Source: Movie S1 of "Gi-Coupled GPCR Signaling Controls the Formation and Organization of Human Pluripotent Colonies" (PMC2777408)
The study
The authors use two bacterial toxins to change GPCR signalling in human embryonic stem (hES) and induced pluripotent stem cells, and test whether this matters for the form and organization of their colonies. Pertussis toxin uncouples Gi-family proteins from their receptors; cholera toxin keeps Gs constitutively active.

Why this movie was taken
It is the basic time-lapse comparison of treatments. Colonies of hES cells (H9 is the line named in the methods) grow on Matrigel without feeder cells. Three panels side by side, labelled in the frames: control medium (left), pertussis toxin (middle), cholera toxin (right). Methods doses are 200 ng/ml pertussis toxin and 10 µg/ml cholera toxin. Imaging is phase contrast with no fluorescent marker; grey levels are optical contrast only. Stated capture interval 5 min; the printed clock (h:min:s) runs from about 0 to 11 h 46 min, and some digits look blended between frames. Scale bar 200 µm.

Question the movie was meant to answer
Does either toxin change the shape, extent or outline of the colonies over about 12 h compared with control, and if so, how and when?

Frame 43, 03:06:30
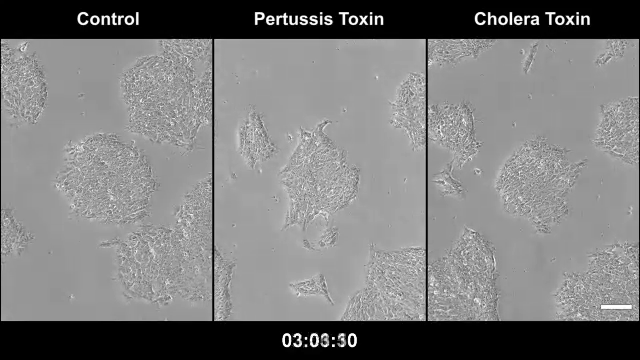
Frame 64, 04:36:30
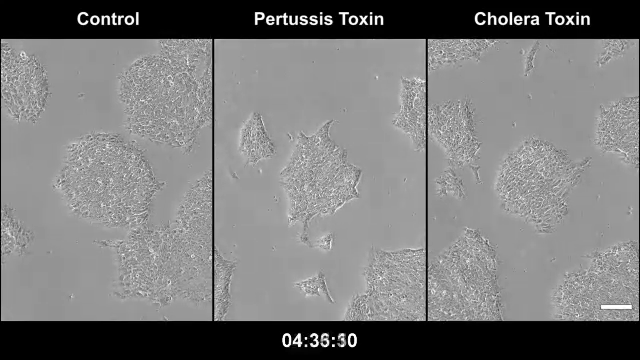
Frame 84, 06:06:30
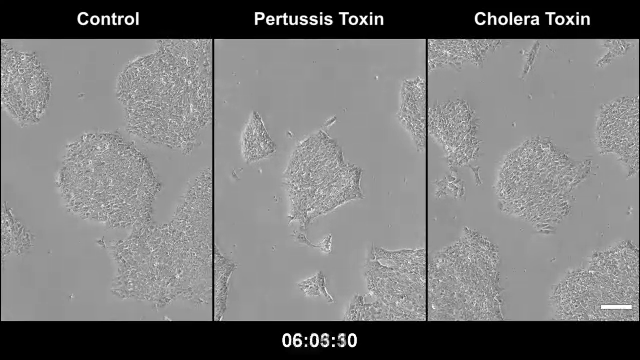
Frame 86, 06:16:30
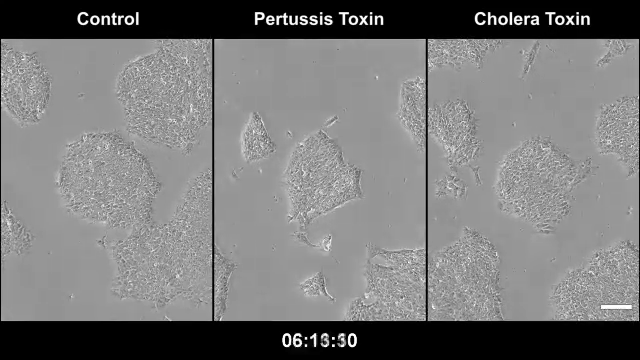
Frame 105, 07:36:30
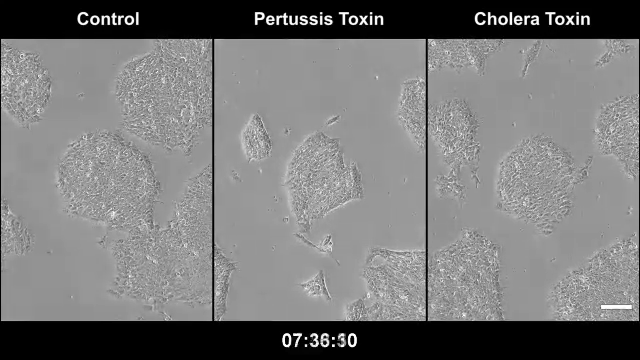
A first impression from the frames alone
Delayed, near-synchronous retraction that stops at a plateau, resembling tissue dewetting with a size dependence. Frames: separate pertussis-treated colonies hold their area until about 1:45, draw in together, and have mostly stopped by about 6:06, while control and cholera-toxin sheets keep gaining area. Smaller colonies lose a larger share, and holes open behind the rim of the large lower colony. Established: adherent epithelial islands can switch between spreading and retracting when contractility outweighs matrix traction, and in other epithelia this balance depends on island size. Inference: loss of Gi input may push hES colonies across such a threshold. Unlike simple loss of protrusion, this would predict a critical colony size, hole opening and a new resting area. Few colonies, shape differences at the start and unknown exposure time limit the claim.

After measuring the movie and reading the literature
Toxin-treated stem cell colonies retract after a delay
In one movie, five of six measured colonies of human stem cells treated with pertussis toxin pulled their edges in, mostly from about two hours onward, but the movie does not show that this is a size-dependent 'dewetting' of the tissue.

The deciding tests - force, rescue with a toxin-resistant Gi, graded colony size - cannot be run on this movie, and the one size comparison it allows comes out against the claim. What can be seen is retraction. Five of six measured pertussis-treated colonies end at 0.48 to 0.86 of their starting area; the sixth, cut by the frame and poorly outlined, ends at about 1.13. Nine of nine control and cholera-toxin colonies end larger. Drift is below one pixel. There is one field per treatment, so these are not independent replicates.

The reader's time course is only partly right. The main colony is steady for roughly 2.5 h, retracts at about 5% per hour and is flat after about 5 h. The upper-right colony and the clump fall below 95% at about 100-140 min and then slow. The small side colony is already losing 6-9% per hour before 1:45 and still shrinks at the end; the large colony pauses and shrinks again after 8 h. A clear plateau appears in two of five, and onsets spread over more than two hours.

Size dependence is not shown. Of three colonies wholly inside the field, the smallest loses less, proportionally, than the middle one. One clear hole opens, in one of six colonies, at a corner that had an arc-shaped feature from the start.

The simplest explanation, inferred, is loss of protrusion and edge attachment, with normal edge tension then drawing in spikes and corners. Some edge positions hardly move, and untreated hES colonies pull inward at their edges. Two measures I first took as support are not specific: the outline also becomes rounder in the control, and texture contrast also rises late in the other panels. A lag fits toxin uptake, but the protocol also adds fresh medium after 2 h, and area in the other panels is flat at about 130-200 min, so medium may shape the apparent onset. Phase contrast cannot tell whether tension rises or resistance falls.

The source paper already reports the contraction, shows it at 0, 4, 8 and 12 h, measures thicker colonies and proposes that Gi supplies an outward force. What remains new is rough kinetics and one hole. Its scratch assay shows pertussis-treated edges staying put or creeping forward, without visible recession. Strict dewetting is not excluded, but unsupported; its defining paper could not be opened. The test is patterned colonies of graded size, with force measurement and no medium change.

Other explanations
1. Active dewetting with a critical size (about 12%). For: retraction of cohesive islands, an edge cable, one hole, a resting area in 2 of 5. Against: no size order in the 3 whole colonies; the hole is at a corner that already had an arc-shaped feature in frames 1-5; scratch edges of pertussis-treated sheets stay put or creep forward for 48 h, which is compatible with a critical size but equally with lost protrusion. Traction and stress: not measured.
2. Medium change at about 2 h sets the timing (about 20% as main cause of the apparent onset). For: the protocol, and control and cholera area flat or slightly dipping at 130-200 min. Against: side colony starts earlier; no decisive optical mark at 2 h; controls do not end smaller.
3. Well or colony difference rather than toxin (about 6%). For: one field per treatment; pertussis colonies look more angular at frame 1. Against: the paper shows retraction in Figure 2 (whether that is this same colony I could not establish) and wound failure with statistics in hES and hiPS cells.
4. Artefact (about 2%). Drift under 1 px; pertussis background dims (165 to 143) but end areas hold at four settings. The jump at frames 120-121 occurs in all panels with a texture dip and looks like a compression keyframe.
5. Cell death: unlikely; the paper's assay shows no apoptosis change (text and Figure 5 legend), at 24 h rather than during this movie.

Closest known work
Nearest: PMC2777408 (opened), the source itself: same retraction, same movie, same outward-force idea. Left as new: only the rough kinetics (loose onset, plateau in 2 of 5) and one corner hole.
PMC4585749 (opened at passages): edges of hES colonies carry high myosin activity and inward traction. Same cell type and edge mechanics; in the passages read, no Gi and no retraction.
PMC6753015, Active wetting of epithelial tissues (could not be opened; known through its citation in PMC11908352 and memory): wetting set by competition between traction and contractile stress; size dependence is from memory. Different cells and trigger.
PMC11908352 (opened at passages): wetting of tumour spheroids; blebbistatin speeds spreading and RhoA activation slows it; different system.
PMC2500174 (opened at passages): ROCK-myosin holds ES cells together; no Gi test in the passages read.
PMC11582147 (opened at passages): toxin entry route; assays at 4 h, lag not measured.
PMC5158192 (abstract only): pertussis toxin inhibits glioma migration.
Searches 17, 18, 23-26, 30, 38 and 39 returned no paper on Gi-loss dewetting of pluripotent colonies; they cover titles and abstracts of open papers only.

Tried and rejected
Wide texture window: enlarged and merged colonies, replaced by a tighter one. Three-segment breakpoint fits: unstable for side and large colony, replaced by sustained-threshold onset and windowed slopes. Automatic hole detector: missed the visible hole, so not used as a negative. Background and texture as a medium-change marker: slow drifts and small steps, no decisive mark at 2 h. Solidity as evidence of toxin-specific rounding: rejected, the control rises too. Core texture as thickening: weak, other panels rise late too. Size scaling across five colonies: rejected, two are cut by the frame.

